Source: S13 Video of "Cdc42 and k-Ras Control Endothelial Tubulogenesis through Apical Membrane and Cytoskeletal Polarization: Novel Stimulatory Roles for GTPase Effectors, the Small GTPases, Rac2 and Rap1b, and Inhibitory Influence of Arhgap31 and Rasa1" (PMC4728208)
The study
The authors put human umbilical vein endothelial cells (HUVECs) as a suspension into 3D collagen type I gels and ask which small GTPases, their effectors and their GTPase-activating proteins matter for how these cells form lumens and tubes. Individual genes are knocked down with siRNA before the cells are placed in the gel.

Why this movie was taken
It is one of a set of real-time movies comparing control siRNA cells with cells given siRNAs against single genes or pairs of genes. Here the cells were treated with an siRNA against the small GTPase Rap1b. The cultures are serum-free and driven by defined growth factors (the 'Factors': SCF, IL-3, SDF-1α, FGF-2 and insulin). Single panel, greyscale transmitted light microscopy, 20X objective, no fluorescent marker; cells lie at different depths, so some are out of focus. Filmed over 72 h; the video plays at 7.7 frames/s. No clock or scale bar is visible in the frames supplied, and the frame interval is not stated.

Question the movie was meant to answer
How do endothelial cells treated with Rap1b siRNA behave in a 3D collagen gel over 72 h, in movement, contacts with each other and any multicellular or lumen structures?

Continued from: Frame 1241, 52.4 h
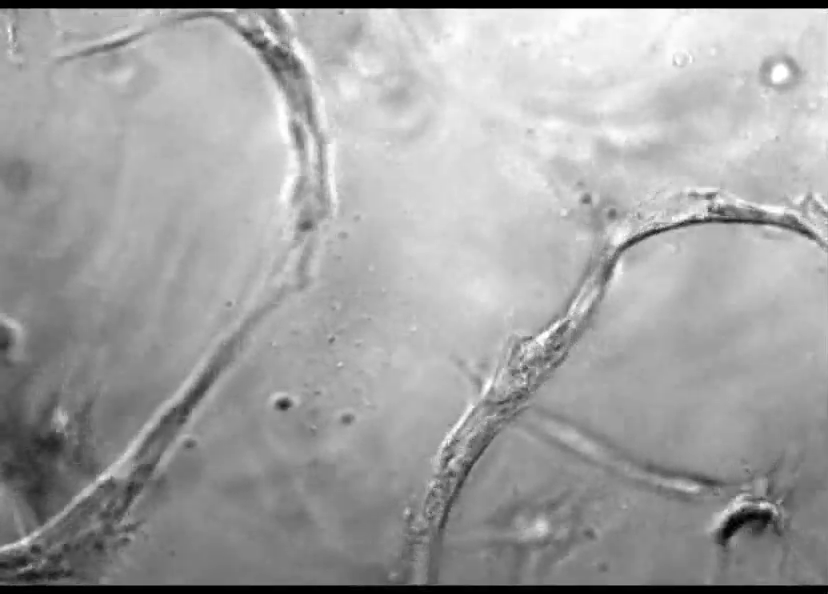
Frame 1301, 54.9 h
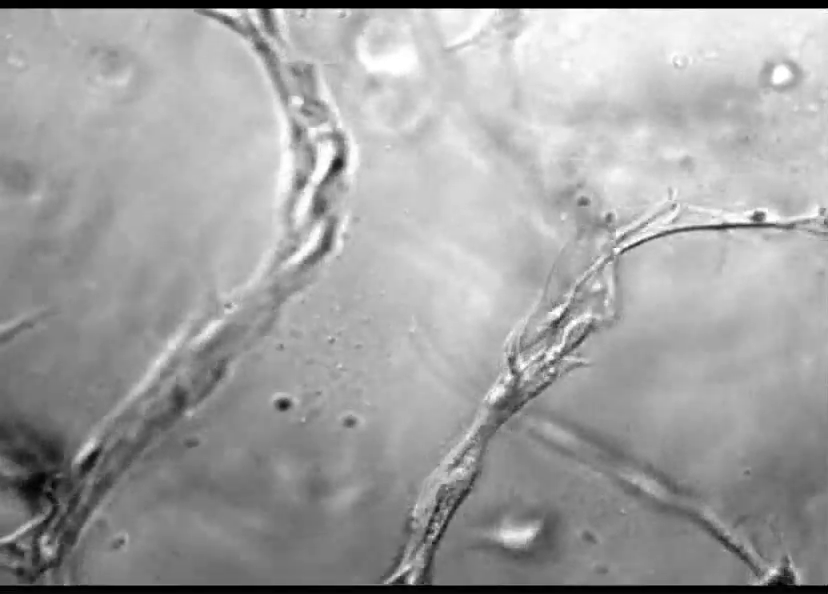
The endothelial cells are thickening the left cord while redistributing mass along the right one, so Rap1b siRNA still permits collective movement along established paths. On the left, material from the lower cluster spreads up the strand from about 53.2 h, making it broad along most of its length by 54.9 h, while the upper cell's leftward process fades. Bright slits appear in its upper part. They are renewed lumen candidates, but separate, twisted slits fit intertwined cells or vacuoles equally well.

On the right, the granular swelling reverses its earlier course: it frays into several pointed protrusions, then advances as a thin, ragged sheet to the corner, probably by Rac1/Cdc42-driven actin. The arch's compartmented body flattens and shifts rightward between about 53.7 and 54.4 h, probably one cell migrating along the bridge, and leaves a taut strand.

The rounded lower-right cell re-extends, forks and slides downward. Its arm lengthens and still appears to meet the main cord, so adhesion there probably withstands the pull.

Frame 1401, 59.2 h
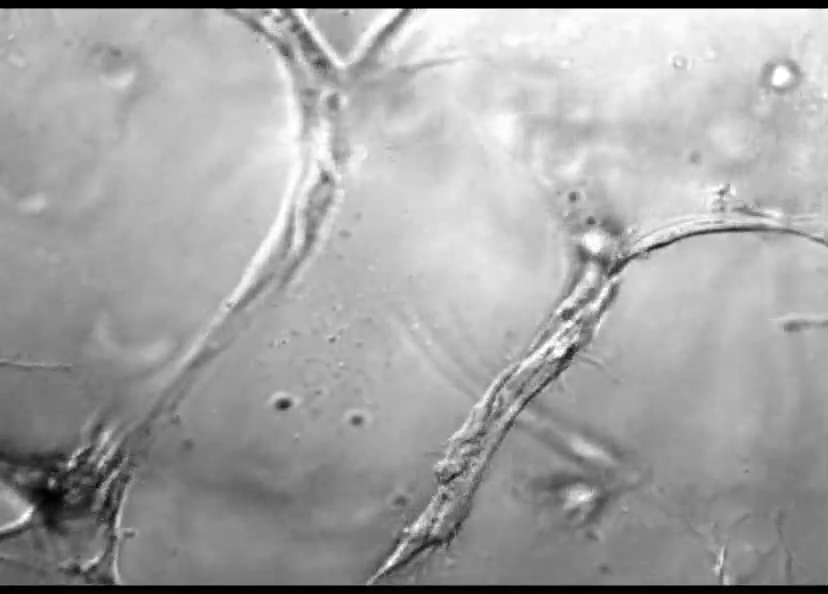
The endothelial cells are holding their two main cords while shifting mass along them, so Rap1b siRNA still spares cord persistence but a continuous lumen is not evident. On the left, a process leaves the upper bend by 56.3 h and thickens into one arm of a Y by 59.2 h, probably through Rac1/Cdc42 protrusion. Below it the cord thins sharply after 57.8 h as cells draw up or back into the ragged cluster, and its bright slits shift and largely fade, favouring intertwined cells or vacuoles over a lumen.

On the right, the ragged sheet leaves a loop beside the cord at 56.3–57.0 h, then fills in as a compact granular cord, so that gap was no stable lumen. The round body lower down, possibly a rounded cell or vacuole, flattens by 59.2 h.

The lower-right cell thins its arm, re-forms and withdraws, leaving fine fibres. The blurred arm continues beyond the cord, so the contact I thought withstood tension may have been overlap in depth.

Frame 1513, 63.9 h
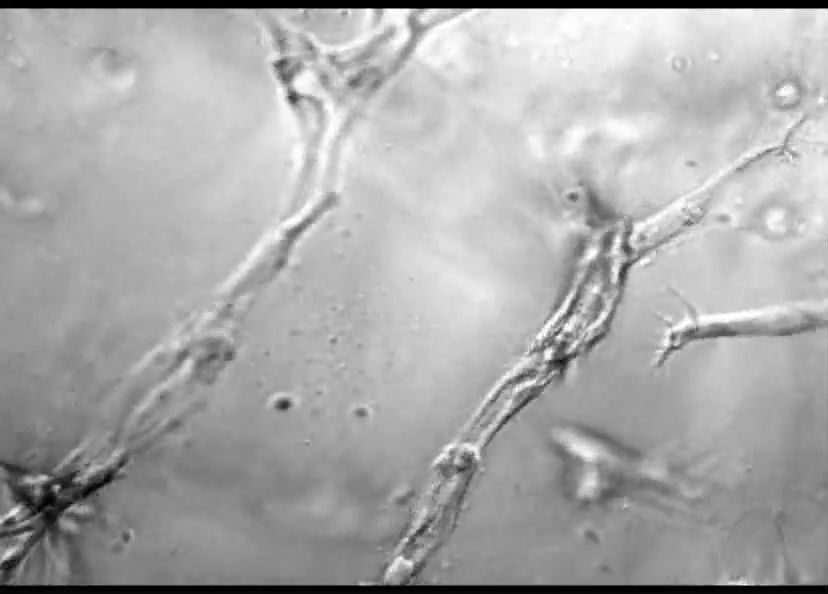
The endothelial cells are replacing a long-held bridge with new invasion fronts, so Rap1b siRNA still leaves protrusion intact late in culture. A thin, spiked veil spreads from the right cord's corner along the arch by 61.5 h. The arch then gives way by 62.3 h, and the veil splits into two arms; the upper becomes a long process with a fingered tip. Probably tension broke the far attachment while Rac1/Cdc42-driven actin advanced the corner cell. Another cell arrives from the right, its spiked tip approaching but not touching the cord.

On the left, cells from the cluster refill the thinned cord from about 60 h, and a granular body gathers there by 63.9 h. The Y junction develops a clear hollow by 63.1 h and its neck shows parallel edges, but a vacuole or adjoining cells would explain these as well as a lumen.

The blurred arm withdraws past the main cord over about half an hour from 63.3 h without visibly disturbing it, supporting overlap in depth. A looping lower-right cell comes and goes.

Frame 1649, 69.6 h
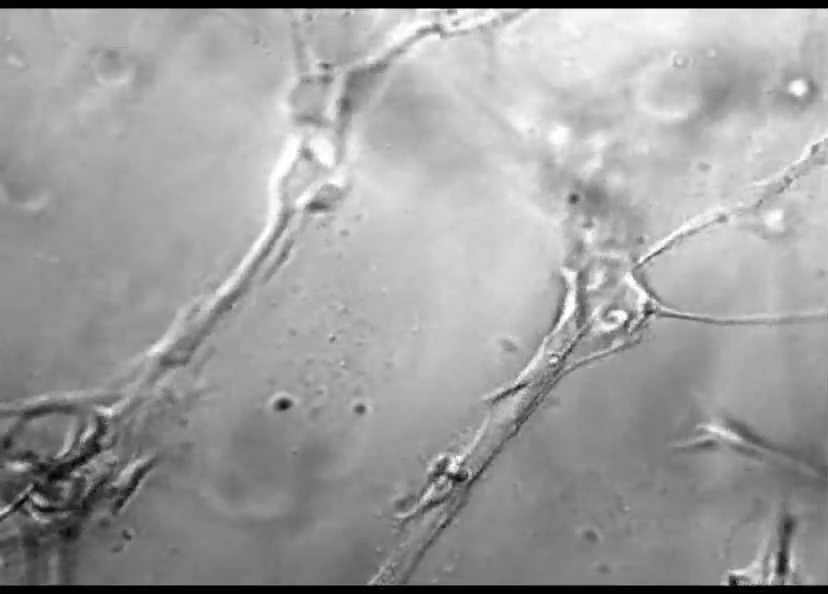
The endothelial cells are turning a late encounter into a tension-bearing node, so Rap1b siRNA still permits new junctions. The cell arriving from the right touches the cord with one thin branch by 64.9 h and has a broader attachment by 65.8 h. Cord and newcomer then merge into a triangular sheet with concave edges, while both right-hand arms thin to taut strands by 69.6 h. Probably Rac1/Cdc42 protrusion made the contact, junctions held, and actomyosin drew cytoplasm into the node. Its bright ring is probably a vacuole.

Below the node, the granular cord opens into a smooth, pale band between two walls at about 66.7–67.4 h, narrows by 67.8 h and widens again by 68.6 h, with lumpy bodies left along one side. This is a better tube candidate than before, but a flattened cell would look similar, and the narrowing suggests it is not yet held open.

On the left, the granular body descends into the cluster, where cells encircle an open space by 67.7 h. The Y junction's hollow shifts and breaks up, favouring vacuoles or gaps between cells over a stable lumen. The lower-right spindle migrates away.

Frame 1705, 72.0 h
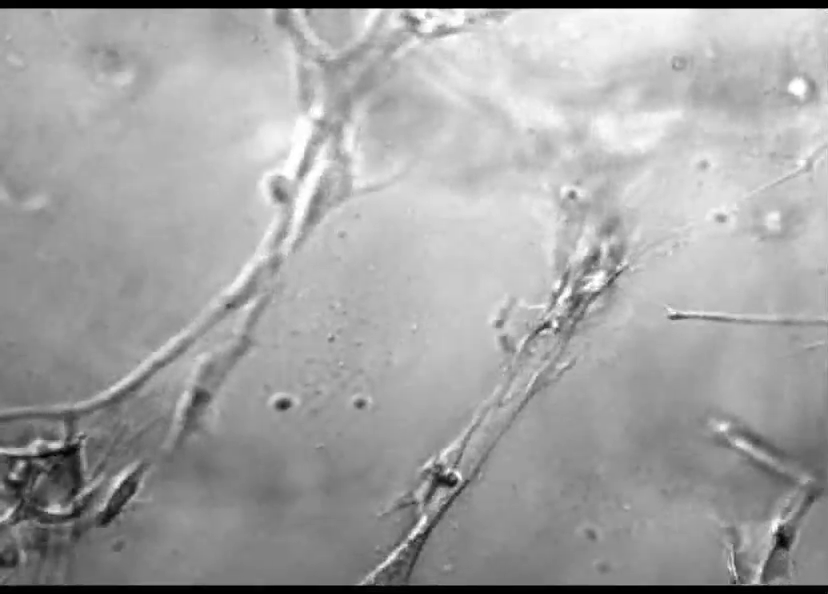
The endothelial cells end the culture by dismantling the new node, so its tension-bearing junctions did not last. The upper right-hand arm thickens by 70.4–70.8 h, then its far end lets go. It shortens to a stub at 71.6 h and is absorbed by 72.0 h, leaving a faint trail, probably as actomyosin hauls a cell into the cord. The lower arm then slackens, parts from the node and recoils to a blunt tip. The triangular sheet collapses into a spiky bundle, and the cord below frays into strands, weakening the tube reading from the last interval.

On the left, a process from above rejoins to form a thick Y, while the cord splits into a smooth, taut strand and a spindle sliding toward the cluster. Its parallel edges therefore probably came partly from adjoining cells.

Over 72 h, Rap1b-siRNA cells invade, connect and form cords, yet keep remodelling them without a clear, lasting lumen. Control-siRNA cells in the same study also break and remake links, so turnover by itself cannot be pinned on Rap1b loss.

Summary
Endothelial cells in collagen build cords by protruding, meeting and pulling. From other work, α2β1 integrin and MT1-MMP are needed for them to form tubes and clear tunnels (PMC9441561), and Rap1 supports integrin and VE-cadherin adhesion (PMC12155061). Here, Rap1b-siRNA cells began mostly round, bearing fine spikes (0 h), and some were polarised and invading by 6.4 h. Contacts formed from about 8–10 h, giving chains by 15–18 h that repeatedly broke and reformed. Two cells rounded up for about half an hour (14.6–15.5 h) and respread without visible division. A long left-hand connection formed by 31.7 h, parted at 36.6 h and was rebuilt more than once. From about 52 h two thick cords dominated, with cell bodies sliding along them, probably by front protrusion and actomyosin-driven rear release. Compartments, slits, hollows and a pale band between two walls appeared (38, 55, 63 and 67–69 h) but shifted, closed or broke up, so vacuoles, flattened cells or gaps between cells fit better than a stable lumen. A new node formed at 65–70 h and came apart by 72 h, leaving two frayed or split cords.

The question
The movie answers this partly. Movement is clear: cells protrude, migrate and retract throughout (18.4, 35.2 h). Contacts are frequent and sometimes last for hours, but most are remodelled; those between cells at different depths are uncertain. Multicellular cords clearly form (35.2, 54.9 h) and two remain at 72.0 h. No continuous, lasting lumen is evident: the slits at 54.9 h did not persist, and the cords at 72.0 h look like strands lying side by side. Two control-siRNA movies of the study help. Control cells also break and remake links (about 37–58 h in one), so turnover is not peculiar to Rap1b siRNA. What differs is persistence: one control holds a broad, pale, walled segment from about 62 to 72 h, and the other holds a remodelling multi-armed node from about 38 to 72 h, whereas the best tube candidate here lasts about 2–3 h and the node a few hours. With one field per condition, no lumen marker and no evidence of knockdown in the movie, this suggests a defect in sustaining lumens but does not prove it. Transmitted light cannot exclude narrow lumens.

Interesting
1. New processes repeatedly followed earlier paths (19–20, 40–42, 52 h), and on the left a thin tip made the link before a cell body travelled along it (31.7–33.5 h). Cells may reuse MT1-MMP-cleared tunnels or tension-aligned collagen. From other work, cells can move through existing tunnels without further MT1-MMP activity (PMC9441561). Reuse is fairly clear; the mechanism is a guess. Image labelled collagen and add an MT1-MMP inhibitor only after first paths form: reuse should survive while new paths fail.

2. Cell mass travelled along cords in both directions, the right-hand swelling reversing between 52 and 55 h. This could be cells migrating over one another, or cytoplasm shifting, and might keep a shared apical surface from settling. Movement is clear, its consequence speculative. Use mosaic nuclear and membrane labels with an apical marker, against control siRNA.

3. Hollows appeared where cords bent or branched (38, 63 h), and a pale band opened, narrowed and reopened below the node (67–69 h), before all were lost. They may be vacuoles that fail to fuse, gaps between cells, or lumens that open but are not held. From other work, vacuole formation and later lumen expansion are separable steps (PMC7307772). Confidence is low. Confocal imaging with podocalyxin, VE-cadherin and fluid-phase dextran would separate these; rescue with siRNA-resistant Rap1b would test dependence on it.

